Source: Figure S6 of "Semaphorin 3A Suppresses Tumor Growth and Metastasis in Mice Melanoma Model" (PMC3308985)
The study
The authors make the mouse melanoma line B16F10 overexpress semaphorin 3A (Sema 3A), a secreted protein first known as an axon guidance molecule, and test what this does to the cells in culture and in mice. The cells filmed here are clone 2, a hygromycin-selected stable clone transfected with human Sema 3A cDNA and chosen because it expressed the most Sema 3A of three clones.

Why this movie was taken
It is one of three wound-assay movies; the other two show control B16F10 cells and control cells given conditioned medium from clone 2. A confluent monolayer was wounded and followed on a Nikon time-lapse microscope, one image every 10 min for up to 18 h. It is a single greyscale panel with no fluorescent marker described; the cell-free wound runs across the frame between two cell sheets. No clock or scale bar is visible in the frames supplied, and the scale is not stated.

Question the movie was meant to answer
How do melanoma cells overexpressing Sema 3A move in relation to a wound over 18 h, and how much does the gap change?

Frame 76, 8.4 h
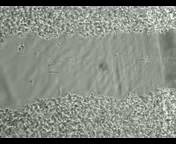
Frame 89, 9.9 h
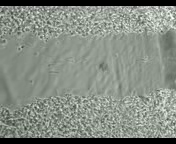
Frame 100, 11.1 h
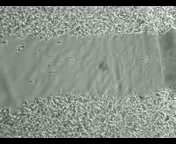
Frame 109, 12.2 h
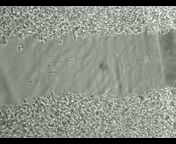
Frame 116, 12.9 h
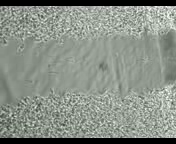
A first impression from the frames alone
Interior cells become more mobile about two hours before the borders advance. The notes record faster change of the interior pattern from about 8 h, while net narrowing begins after about 10 h. They also record a similar rise with clone 2 medium but a steady control interior. That order suggests a sheet-wide change in state, such as contact loosening, unjamming or receptor desensitisation, rather than leaders dragging followers. In other epithelia unjamming can precede collective flow. Focus and texture changes are serious rivals, and no nuclei are resolved.

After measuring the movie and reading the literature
Whole melanoma sheet stirs before wound edges advance
In one film of melanoma cells making semaphorin 3A, the pattern of cells across the whole sheet began changing three to four times faster roughly one to two hours before the wound edges clearly sped up; one film of control cells given their medium was similar, and one film of untreated control cells showed no such rise.

When a cell sheet is wounded, the usual order is that cells at the edge move first and those behind are recruited later. In this film of melanoma cells overexpressing semaphorin 3A the order looks different. The main limits come first: there is one film per condition, no nuclei, no unwounded sheet and no film of control-cell conditioned medium, so the cause cannot be tested.

The sheet is mostly quiet for about 7.5 hours and the gap barely changes. From about 8 h the pattern of cells changes faster in all 6 row bands measured: change per 30 min rises from 0.13-0.16 to about 0.5 by 12 h. The gap is 55.2 px wide at 8 h and still 54.6 px at 10 h, and only then shrinks steadily. The interior leads in 10 of 12 column blocks, by a median of 1.95 h; half-rise times give 1.1-2.0 h, with limits 0.2-2.7 h. Against this, a model with no delay fits almost as well as one with 0.75 h. The rise is firm; its lead is probable and of uncertain length.

The change is not a jitter in place. Late in the film the pattern is forgotten within 2.5-4 h. Local tracking shows larger, weakly coordinated steps from 9 h, and net drift toward the gap only at 13-16 h. Steady contrast and sharpness and no whole-sheet shifts make defocus or stage jitter unlikely.

Control cells given clone 2 medium repeat the rise in 6 of 6 bands, with interior first in 9 of 12 blocks, though slow border advance is already under way. In untreated control cells the four deep bands stay low while the wound closes, and activity spreads inward from the edge. Their block order, 7 of 12, is chance and shows how noisy single blocks are.

A sheet-wide change rather than leaders pulling followers is thus partly supported for clone 2. Unjamming, contact loosening and receptor desensitisation are untested. Cells near the margin mobilise at nearly the same time, so the lead is over net advance, not over marginal cells. Recovery from a culture condition rivals a semaphorin effect.

The paper reports only slower closure, with 0 and 18 h stills. Sheet-wide mobilisation without a wound is known in serum-stimulated keratinocytes, and edge-first waves in wounded sheets. This is a new case of a known kind. What remains open is whether semaphorin 3A delays and disorients motion rather than suppressing it.

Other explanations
1. Recovery from a condition shared by the two slow films (temperature, depleted or conditioned medium, serum or growth factors, wounding stress), not semaphorin-specific: about 45% as the cause; compatible with the best explanation. For: sheet-wide timing. Against: the control, nominally the same protocol, shows no deep rise. One film each, so not separable.

2. The lead is only a detection delay or a nonlinear link between random motion and border shift, with both starting together: about 35%. For: zero-delay r=0.961 in clone 2. Against: at half-rise of mobility (10.4 h) border speed is below quarter-rise (10.7-11.1 h); 10 of 12 blocks.

3. Faster shape change, blebbing or rounding without cell exchange: about 20%. For: resolution, weak coordination. Against: correlation decays to near zero in 2.5-4 h; tracked steps rise.

4. Focus, texture drift, stage jitter or codec: about 7%. Against: steady contrast, sharpness and autocorrelation; 0 of 50 global shifts; a blur of sigma 1.5 px would be needed for 0.23.

5. Leaders dragging followers in clone 2: about 5%. Against: no edge-first gradient, edge-shape change later. It fits the control better.

6. Crowding or division: not testable; peak counts change only slightly.

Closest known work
Nearest opened: PMC6131553 (passages): serum-restimulated quiescent keratinocyte sheets migrate across the whole sheet without any wound. Same: bulk mobilises independently of an edge. Differs: imposed serum trigger, long-range coordination, no semaphorin.

PMC9371707 (opened, passages): same system; displacement activates 5-8 h after serum, called fluidization, with little neighbour exchange. Same: hours of delay, then bulk motion. Differs: imposed trigger, coordinated flow.

PMC4109844 (opened, passages): waves of acceleration, then directionality about an hour later, move backward from the wound edge in DA3 cells. Same: motility before direction. Differs: edge first, as in our control.

PMC7235313 (opened, passages): cells deep in the bulk start later than those at the front; opposite order.

PMC3435317 (opened, passages): texture and velocity analysis of wound films; cites backward mobilisation. PMC7991799 (opened, passages): frequent scratch-assay sampling; no interior lead in the passages read.

PMC5274681 (abstract start only): Sema3A inhibits MDA-MB-231 migration and spreading. PMC3056603, edge-to-interior mobilisation, could not be opened.

Left as new: a bulk rise before accelerated border advance in a wounded melanoma sheet under semaphorin conditions, one film each.

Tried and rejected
Duplicate frames removed. A first decorrelation measure kept a static border component, giving a false floor of 0.45 in decay curves; replaced by cropping first. Distance-to-gap 3-SD onsets in clone 2 put the margin last (10.7 against 8.4-9.1 h for three deeper bins, 9.6 h for the next), but half-times (10.7-11.1 h) do not. Row bands: the top sheet shows far rows first (7.7, 8.1, 8.5 h), the bottom sheet has no gradient (8.0, 8.0, 8.1 h); so 'interior before marginal cells' is dropped. Delayed regression does not separate 0.75 h from zero in clone 2; in S7 the best delay is 2.0 h (0.881 against 0.823). Block hinges in the control are chance (7 of 12), so single blocks are not evidence. Contrast, sharpness, texture size, orientation and peak density show no step at onset. Coherent flow at onset rejected: best-shift matching barely raises the correlation. Single cells and divisions could not be resolved.

